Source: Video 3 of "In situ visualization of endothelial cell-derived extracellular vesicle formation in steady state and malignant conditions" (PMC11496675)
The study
The authors use intravital two-photon microscopy of the bone marrow in the calvarium (skull) of living, anaesthetised mice to follow endothelial cells, the cells lining blood vessels, and ask how they behave in healthy animals and in animals with blood cancer.

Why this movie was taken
It belongs to the healthy, steady-state part; no leukaemia cells are described for it. The mouse is Flk1-GFP: GFP is expressed under control of vegfr2 (Flk1) and marks endothelial cells, mostly in the cytoplasm (green). Grey is bone, seen by the second harmonic signal of collagen. A single panel shows a 3D processed view of z-stacks with a grid; the viewpoint and zoom change during the movie, so apparent motion or size change can come from the display. Stacks in these experiments were taken every 2-3 min, with 5 µm z steps. The printed clock is min:s, from about 70:57 (first value hard to read) to 105:21. The scale bar reads 20 µm at the start and 10 µm at the end.

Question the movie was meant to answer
What do GFP-positive endothelial cells in the vessel wall do over time in the living marrow, and does their shape or outline change?

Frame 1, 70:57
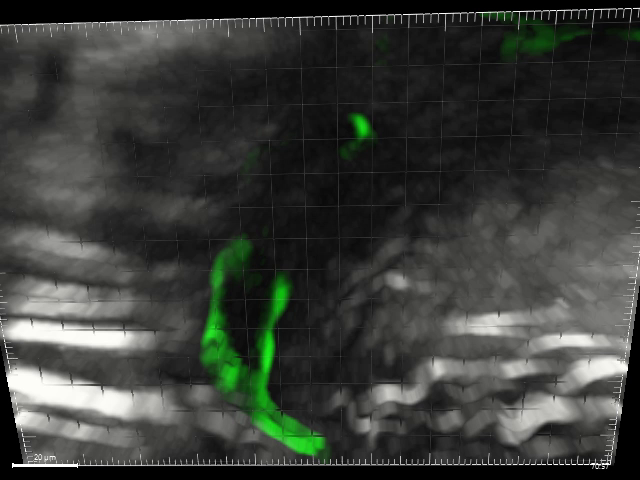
Endothelial cells here line a small vessel in the living skull marrow, forming the thin barrier that blood cells cross when they enter or leave. Their survival, junctions and actin-based shape are regulated partly by VEGF acting through VEGFR2. In adult vessels these cells are usually considered quiescent and flattened along the wall, although marrow sinusoids are known to be thin-walled and to remodel. GFP reports Flk1 promoter activity and fills the cytoplasm, so its outline approximates cell shape, and any piece of cytoplasm that leaves a cell should carry GFP with it; it does not measure receptor signalling. The experiment asks whether that outline holds steady or changes over about half an hour in a healthy animal.

At the outset the endothelium is drawn out into two slender limbs, roughly 40 µm long, which converge on a common stem running alongside the bone. The limbs are very probably opposite walls of one vessel, with a lumen some 15–20 µm wide between them: a maximum projection of this same vessel in a companion recording shows both continuing as the two sides of one tube. A small GFP-positive crescent, isolated here, lies along that tube's wall in the projection. Wavy and straight collagen bundles mark bone flanking the collagen-poor, presumably marrow, space. Cell borders and blood are unmarked, so cells cannot be counted, flow is not shown, and one frame cannot show whether the limbs are moving.

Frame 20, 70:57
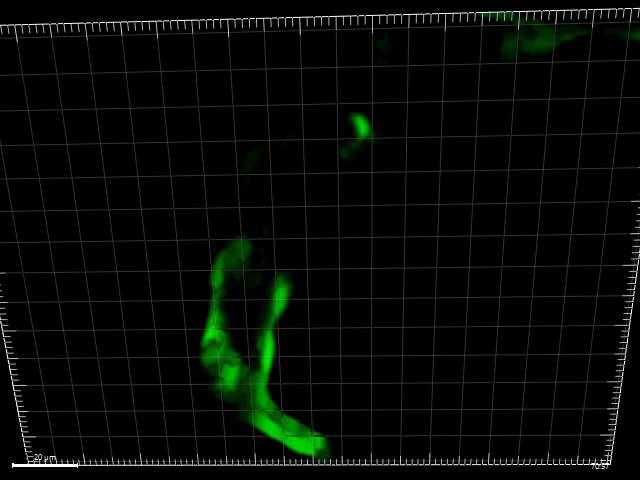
The endothelium has not changed: the clock still reads 70:57, and only the collagen signal has been removed from the display, so the bone has not been lost. Both limbs, their shared stem and the crescent keep their shape and place.

Without the bone, very faint GFP patches are easier to see beyond the tip of the limb nearer the straight collagen bundles, partly spanning the gap toward the crescent. They fit a vessel wall that carries on past the limbs but is too thin or too deep to show well here, as the companion projection of this vessel indicates; the patches alone do not form a continuous wall.

That same limb is thick and lumpy near the stem and narrow farther along. Endothelial cells generally bulge around the nucleus and thin out toward their edges, so the thick part may be a cell body, overlapping cells or wall seen partly face-on; without nuclear or junction markers, this remains a guess.

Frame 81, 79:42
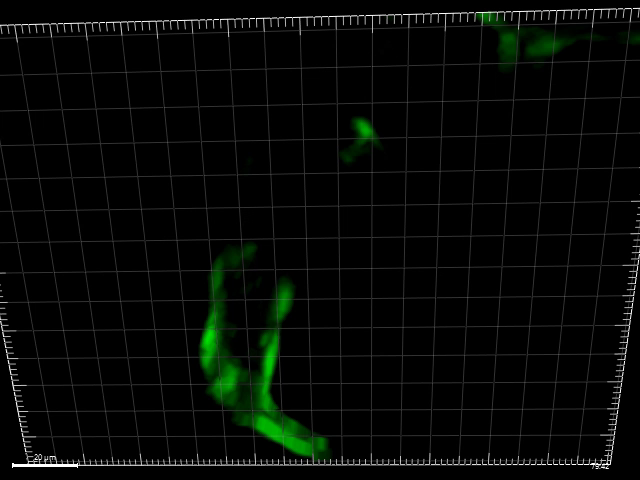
Over nearly nine minutes the endothelium keeps its overall layout while its outline changes locally, which suggests cells reshaping in place rather than migrating. Both limbs still join the same stem, and neither has clearly lengthened. In the thick part of the limb nearer the straight collagen bundles, the lumpy, partly hollow GFP pattern has become a smoother streak along the outer edge, with a separate mass toward the stem. The other limb now carries a small bump, a few micrometres across, facing the gap, which is probably the lumen.

A bump on the luminal face could be a bleb, in which membrane swells outward where the actin cortex has loosened, an actin-driven ruffle, or an endothelial fold pushed inward by a blood cell outside the wall. A slight depth shift between 5 µm optical steps could also bring it into view, and shifted depth or dimmer signal could explain the thinner limb tip and the crescent's altered shape.

The faint patches toward the crescent have almost vanished. The companion projection still shows vessel wall continuing there, so this is weaker detection, not endothelium retracting.

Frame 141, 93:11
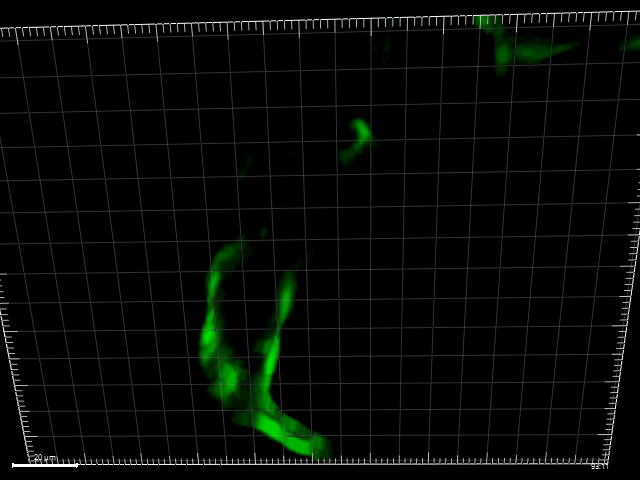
The endothelium holds its architecture for another 13 minutes: both limbs stay joined to the stem, and their spacing barely changes, as expected if these cells are anchored in a vessel wall. Remodelling, if any, is confined to margins and thin parts. The curved end of the limb with the lumpy base first looks diffuse, then becomes a more continuous GFP-filled arc, mostly before the last few minutes. Cytoplasm may have moved into a thin region, or that region may have shifted within the 5 µm optical sampling.

The bump facing the gap fades and then reappears at nearly the same site by about 92:30, so it is not a steadily growing protrusion. Repeated blebbing or ruffling at one place on the cell surface, blood cells pressing on the wall, or sampling flicker could each explain it.

The opposite limb's blunt tip now tapers, with faint GFP specks beyond both tips. They lie where the vessel wall is known from the companion projection to continue, so their late, patchy appearance marks detection of thin endothelium rather than extension.

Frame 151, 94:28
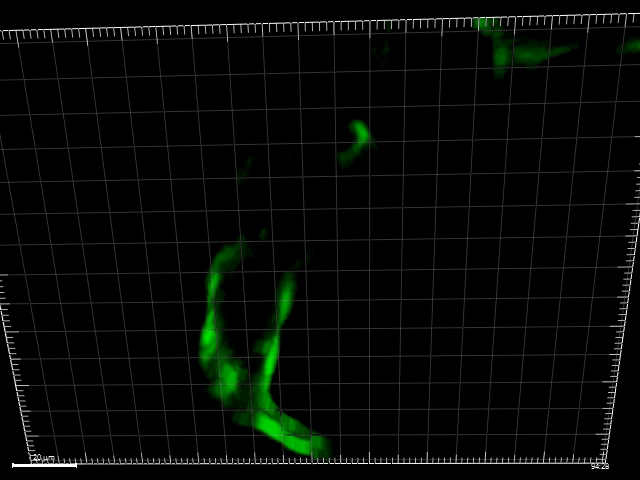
The endothelium does not visibly change over these 77 seconds. Both limbs, the bump facing the gap, the crescent and the faint specks beyond the limb tips keep their shape, and the slight overall shift is the display view turning.

This says little about how stable the cells are. A new stack was taken only every 2–3 minutes, so the whole interval may show a single stack, held or interpolated between clock readings. The persistence of the bump and specks is therefore not independent evidence that they are real, lasting endothelial structures, and any ruffle that forms and collapses within a minute or so would be missed. By the same reasoning, the smooth or stepwise timing of the earlier outline changes should not be read as the speed of the cells. Only differences that persist across several stacks can count as remodelling.

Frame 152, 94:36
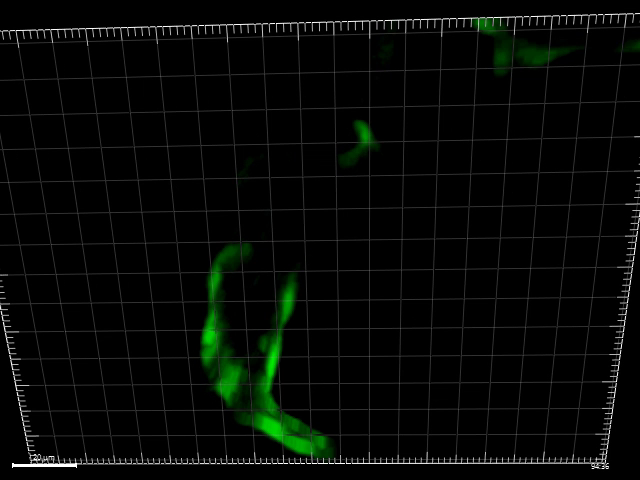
The endothelium keeps its framework but its thin margins differ, and because the change appears within 8 s of clock time after a static stretch, it most likely marks a new stack, with the cells having had about two minutes to change. The curved limb's frayed end is now a smooth, blunt arc hooking toward the gap, the crescent has gained a forked outline, and both limbs still meet the stem.

The bump facing the lumen persists into this new stack as a more distinct knob, roughly 2 by 4 µm, partly set off from the wall. A real feature is therefore more likely than flicker. Its rounded head and narrowing base suit a membrane bleb filled with endothelial cytoplasm, although a fold of the thin wall or a ruffle is not excluded. The specks beyond the limb tips have mostly faded, as thin wall at the edge of detection would. Rounding of the arc could be an edge retracting and smoothing, but a small depth shift between 5 µm steps would look similar.

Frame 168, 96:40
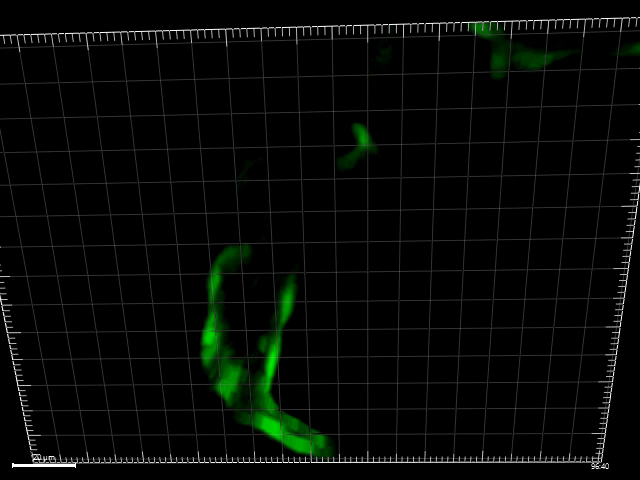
The endothelium shows no visible change over these two minutes. The hooked arc, the knob facing the gap, the forked crescent and the more distant GFP-positive segments all keep their outlines, and the small common shift is the display tilting.

Even the fine mottling of GFP in the limbs and stem is preserved. Living cytoplasm imaged afresh would normally differ at least slightly in noise, so this is probably the same stack held on display. A hold of about two minutes after the abrupt change near 94:36 fits the 2–3 min sampling and supports the view that the change marked a new stack.

The stillness is therefore not evidence that the endothelial cells are quiescent, nor does it add support for the knob being a lasting protrusion. Whether the arc's rounded edge and the knob persist, retract or grow can only be judged from the next stack.

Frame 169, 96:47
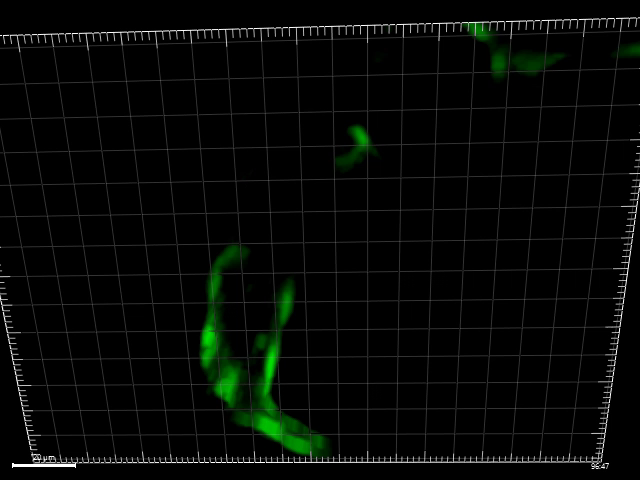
The endothelium is blebbing into the lumen: the knob survives what is very probably the next stack, since GFP detail changes everywhere within 7 s of clock time, 2 min 11 s after the last such jump. It stays beside the same stretch of limb but is rounder and more set off by a darker cleft, as a bleb whose neck is narrowing would be. In the companion projection of this vessel, the authors label this site a bleb at this same time. Blebs generally form where the cytoskeleton under the membrane is cut or detached, for example by calcium-activated proteases (PMC10301899); nothing in this movie reports that step, and a slight depth shift could also open the cleft.

The hooked arc is blunt, with no clear advance or retraction. The opposite limb loses its faint tapered tip, but the remaining specks and other dim patches fade too, so weaker detection is likelier than retraction. The wall itself stays anchored while its luminal surface changes.

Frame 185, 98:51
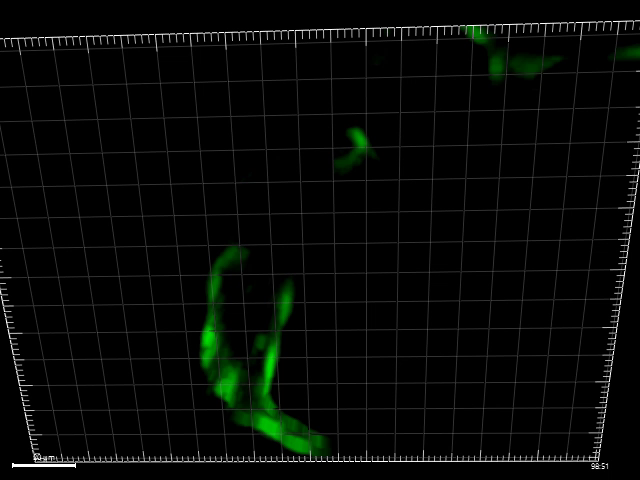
The endothelium shows no visible change over these 2 min 4 s. Both limbs, the hooked arc, the knob with its cleft and the forked crescent keep their outlines and their internal GFP mottling, while the whole scene tilts slightly with the display.

As in the hold before 96:47, such exact preservation points to one stack kept on display, so the cells were probably not sampled again. This second hold of about two minutes strengthens the reading that the changes at 94:36 and 96:47 were new stacks. It also means that the knob and arc are still supported by only those two recent samplings, and that the cleft, seen clearly in just one of them, could be either a real narrowing of the knob's base or a small depth shift.

Endothelial margins can ruffle and settle within a minute or so in other settings, and nothing here could detect or exclude that.

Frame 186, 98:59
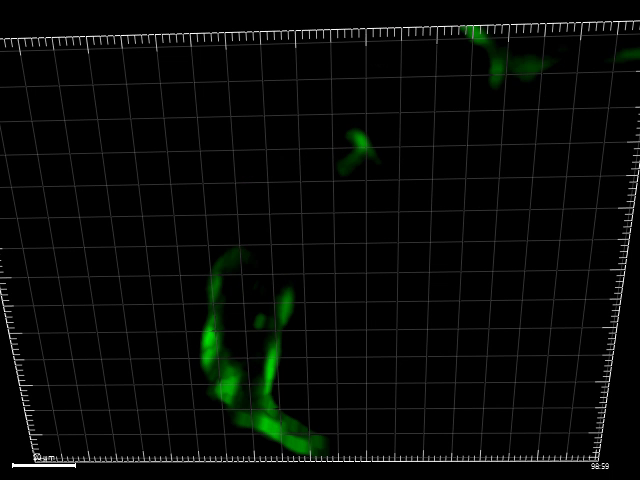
The endothelium appears to release a vesicle: the knob is gone from its site on the limb, and a compact GFP-positive island, about 2.5 by 4 µm, now lies in the lumen some 6–7 µm farther along, with at most a faint bridge to the wall. GFP detail changes throughout within 8 s, 2 min 12 s after the last such jump, so this is very probably a new stack and the move could have taken up to those two minutes.

The limbs and stem stay in place, so a display shift cannot explain it. The authors describe the movie as extracellular vesicle formation, and in their projection of this vessel they label a bleb one stack earlier and a free vesicle now, where no such body lay in the lumen before. Because cytoplasmic GFP fills it, the body carries endothelial cytoplasm; it is far too small for a whole cell. Membrane cutting itself is not seen, so a thread too thin to detect could still hold it, and a second body arriving from elsewhere is less likely but possible.

The hooked arc and the opposite limb's tip both dim, and collagen in the projection changes slightly at the same time, so a small depth shift is likelier there than retraction.

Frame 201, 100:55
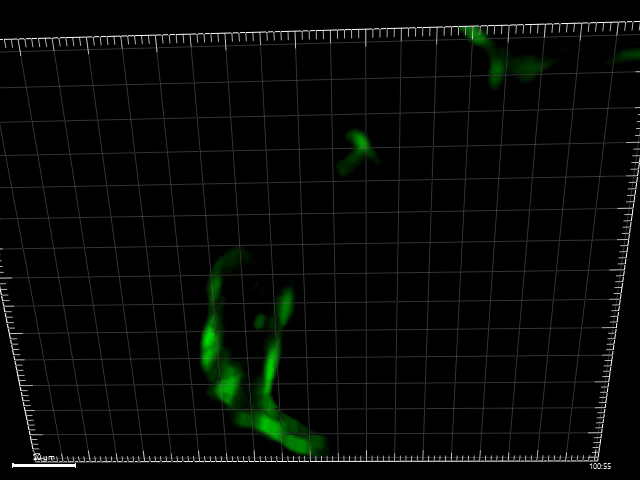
The endothelium shows no visible change over these 1 min 56 s. Both limbs, the stem, the dimmed arc, the forked crescent and the small GFP-positive vesicle in the lumen keep their outlines and fine mottling.

As in the two earlier holds, this is most likely one stack kept on display, so the cells were probably not sampled again, and the vesicle's stillness does not show that it was stationary. A free body in fast flow would normally be carried off within seconds; one that is tethered by a thin thread, stuck to the wall or in a slow-flowing vessel would remain nearby. The next stack could help separate these. The dimmer arc likewise cannot yet be called retraction.

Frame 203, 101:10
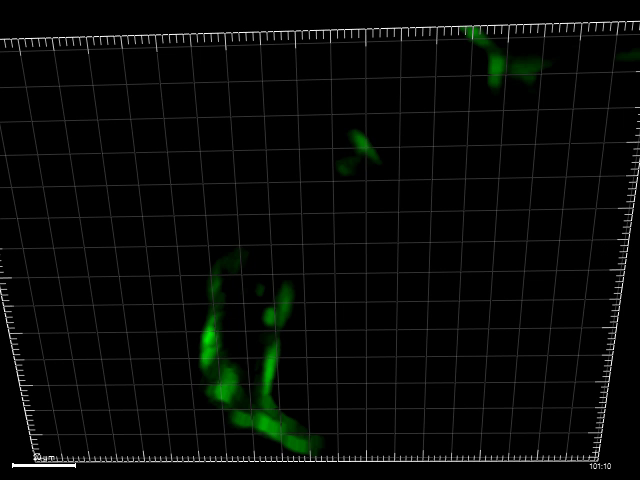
The vesicle released from the endothelium has not been washed away: it now lies against the outer part of the same limb, about 3–4 µm from where it was, rounder and nearly twice as bright. GFP detail changes throughout by 101:10, about 2 min 11 s after the last such jump, so this is very probably a new stack and the path in between was not sampled.

The companion projection also shows one bright body close to this wall at this time. Staying so near fits a vesicle that has stuck to the endothelium, still hangs by a fine thread or sits in slow flow; brightening probably means more of it is now within the sampled depth. A second, smaller speck brightens farther along the lumen where only a trace was visible before. It could be another vesicle, but it cannot yet be called newly formed.

Beside the vesicle the limb's GFP is nearly interrupted in this view, yet the projection shows a thin wall still running through, so there is no break. The arc, the stem and the opposite limb's tip dim together while the vesicle brightens, which suggests that the sampled depth is shifting rather than that the wall is retracting.

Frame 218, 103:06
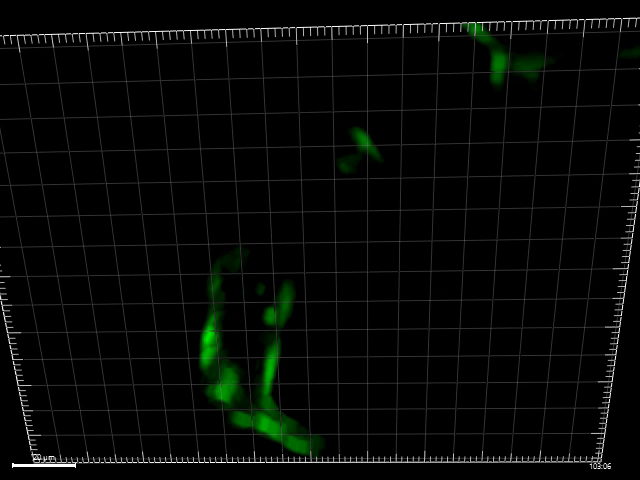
The endothelium shows no visible change over these 1 min 56 s. Both limbs and the stem, the vesicle against the limb, the weakly labelled wall beside it, the second speck, the frayed arc and the split crescent all keep their outlines and fine mottling, while the display tilts slightly.

As in the earlier holds, this is most likely one stack kept on view, so the cells were probably not sampled again. The vesicle's contact with the limb and the brighter second speck therefore still rest on a single sampling of each position here, and the stillness does not show stable attachment. A vesicle that stays near this site in the next stack would fit adhesion, a tether or slow flow; one that disappears would fit release into moving blood.

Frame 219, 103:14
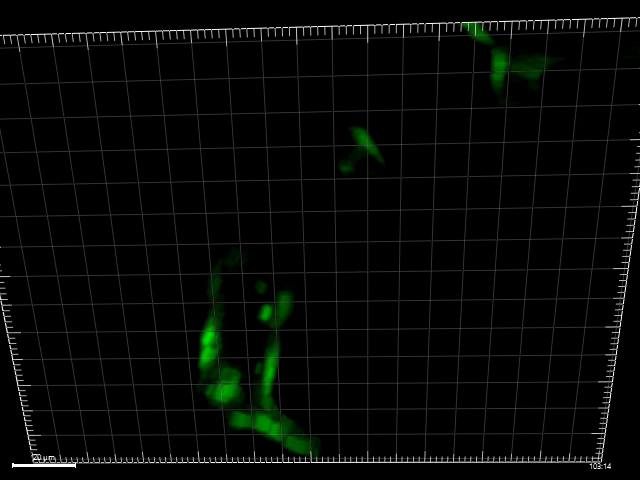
The endothelial vesicle stays near its earlier site but is separated from the limb by a thin dark cleft, brighter again and slightly narrower. GFP detail changes throughout, about 2 min 4 s after the last such jump, so this is very probably a new stack.

Its persistence within about 2 µm fits a vesicle adhering to or held near the wall, and argues against debris in fast flow. Faint GFP at the foot of the limb's outer segment could be part of a tether, but does not prove one. The companion projection shows the same body, clear of the wall, and the wall beside it unbroken though weakly labelled.

The second speck also survives resampling and appears in the projection, so it is unlikely to be noise and may be a second vesicle; its release was not seen. A third, fainter speck now lies beside the same limb nearer the stem, and may be another bleb or a fold newly within the sampled depth. The arc and stem dim further without shortening, as depth drift would produce.

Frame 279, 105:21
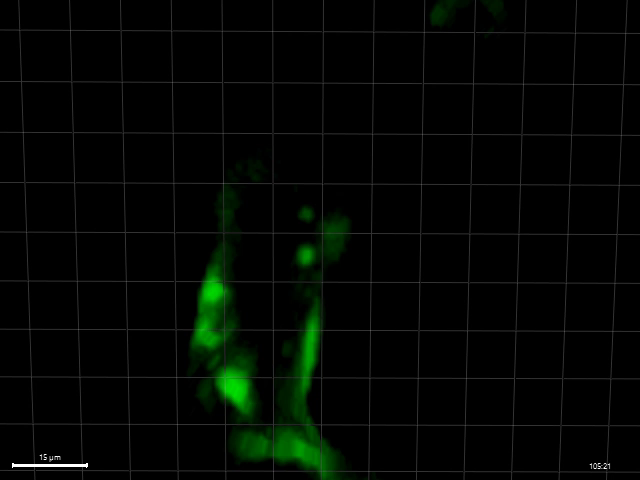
The endothelium keeps its anchored framework, and the vesicle it appears to have shed is still beside the wall. The pattern changes by 105:21, about 2 min 7 s after the last such jump, so this is probably one more stack; the enlargement and the vesicle's later rounding come from the zooming, turning view, not from growth. Limb spacing stays close to 18 µm.

The largest change in the wall is at the base of the lumpy limb, where a broad, diffuse GFP mass becomes compact and bright, tapering toward the stem. Cytoplasm may have shifted around a cell body, or the cell may have moved slightly in depth.

The vesicle, bright for three stacks, and the smaller specks survive again, and the second speck brightens. The wall beside them is nearly interrupted in this view, but the companion projection shows it continuous, bowing away from the vesicle, with the limb's outer end still bright. So the dimming here is mostly a matter of sampled depth, while the vesicle is a separate body in the lumen.

Overall, the movie shows blebbing and apparent vesicle release from an otherwise stable endothelium, without clear migration or sprouting.

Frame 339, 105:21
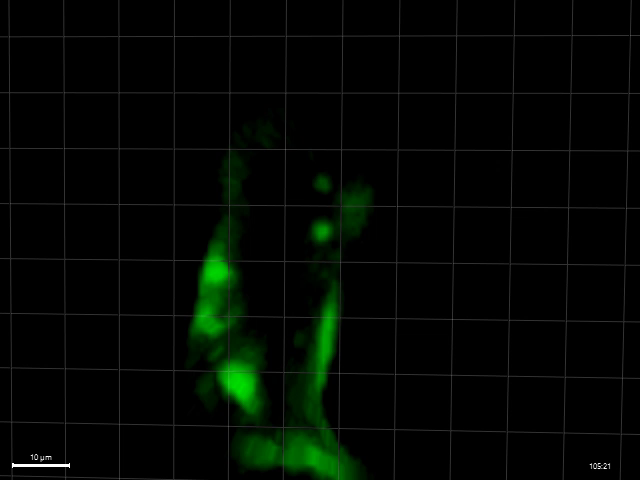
The endothelium does not change here: the clock stays at 105:21, and the final stack is only turned and zoomed. The limbs, stem and compact mass keep their GFP patterns, and the crescent has merely left the view.

Seen from slightly different angles, the vesicle, about 3 µm across at half its brightness, stays separated from the neighbouring limb by a narrow unlabelled cleft. The turn is small and the vesicle is smaller than one 5 µm optical step, so a thin tether could still go undetected. It is too small for a whole endothelial cell, but large for a vesicle: microvesicles are usually put at 0.2–1 µm and apoptotic bodies at 1–5 µm (PMC10301899), while even larger vesicles carrying mitochondria have been isolated from normal mouse marrow (PMC11906356). Size alone therefore does not tell living release from cell death. The parent limb does not break up during the movie, which favours release from a surviving cell, but no death marker is present.

Across the movie, the endothelial framework stays anchored while its luminal surface blebs and a GFP-filled body separates.

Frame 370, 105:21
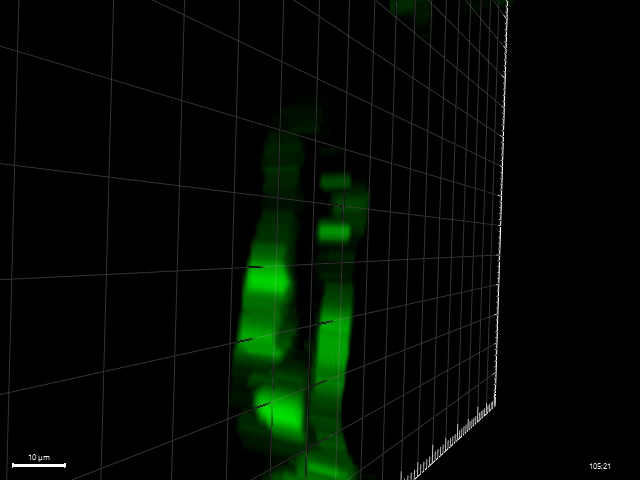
The endothelium does not change: the clock stays at 105:21 while the last stack is turned almost edge-on, so the limbs' apparent broadening and approach are not cell behaviour. The turn instead shows how little of the cells' depth is captured. The limbs, compact mass and vesicle all become flat-sided slabs of similar depth, roughly 5 µm allowing for the tilt, with the same GFP pattern carried straight through. This part of the vessel therefore probably rests on about one optical plane.

Two limbs flanking an unlabelled gap are what a thin slice through a tubular endothelial wall should look like, and the companion projection of this vessel shows such a tube. The vesicle's bar shape is not its true form: a roughly spherical body sampled in one plane would look the same, and a thread above or below the slice would be missed.

With so little depth, small drift can explain why the arc, stem and limb tip dimmed. It explains the vesicle less well, because the projection, which still shows wall that this slab has lost, also shows the vesicle as a separate body that was absent before its release.

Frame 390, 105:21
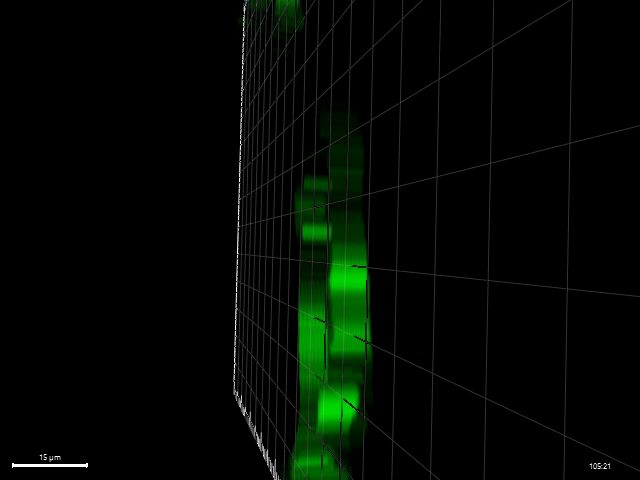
The endothelium does not change: the clock stays at 105:21, and the same stack is turned through edge-on to the opposite side. The limbs exchange places, and their GFP breaks into streaks at exact edge-on and then returns with the same pattern, so neither cells crossing nor fragmentation occurred.

Near edge-on, the limbs, compact mass and vesicle collapse into one strip only several micrometres deep, supporting the earlier reading that this stretch is sampled by about one optical plane. No GFP-positive roof or floor joins the limbs within that slice, as expected for a vessel cut lengthwise with its curved walls above and below left out.

The vesicle shows no clear tether from the reverse side either, though a neck outside the slice would be missed. The turn adds no new event: the evidence that the endothelium blebbed and released this body comes from the differences between earlier stacks.

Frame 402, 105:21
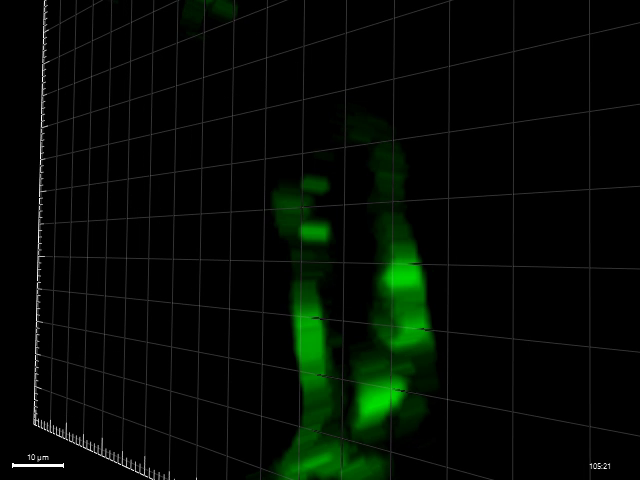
The endothelium does not change: the clock stays at 105:21, and the gap between the limbs widens only because the last stack turns away from edge-on. The limbs regain the same spacing and GFP pattern, so the wall has neither dilated nor moved.

The opening view does show how the parts relate. The compact mass at the base of the lumpy limb is linked to the brighter segment beyond it by weak GFP bands, so it is probably part of the same wall, perhaps a thick cell body joined by thinner cytoplasm, rather than a separate cell. That brighter segment partly encloses a dimmer pocket, which could be a nuclear region or a fold; no nuclear marker distinguishes them.

On the opposite limb, the vesicle and second speck both lie on the luminal side, beside the weakly labelled stretch and dim outer segment. The vesicle thus rests close to the wall that appears to have produced it, possibly adhering to it or held by a neck that is not visible. The second speck resembles it on a smaller scale, but how it formed was not seen.

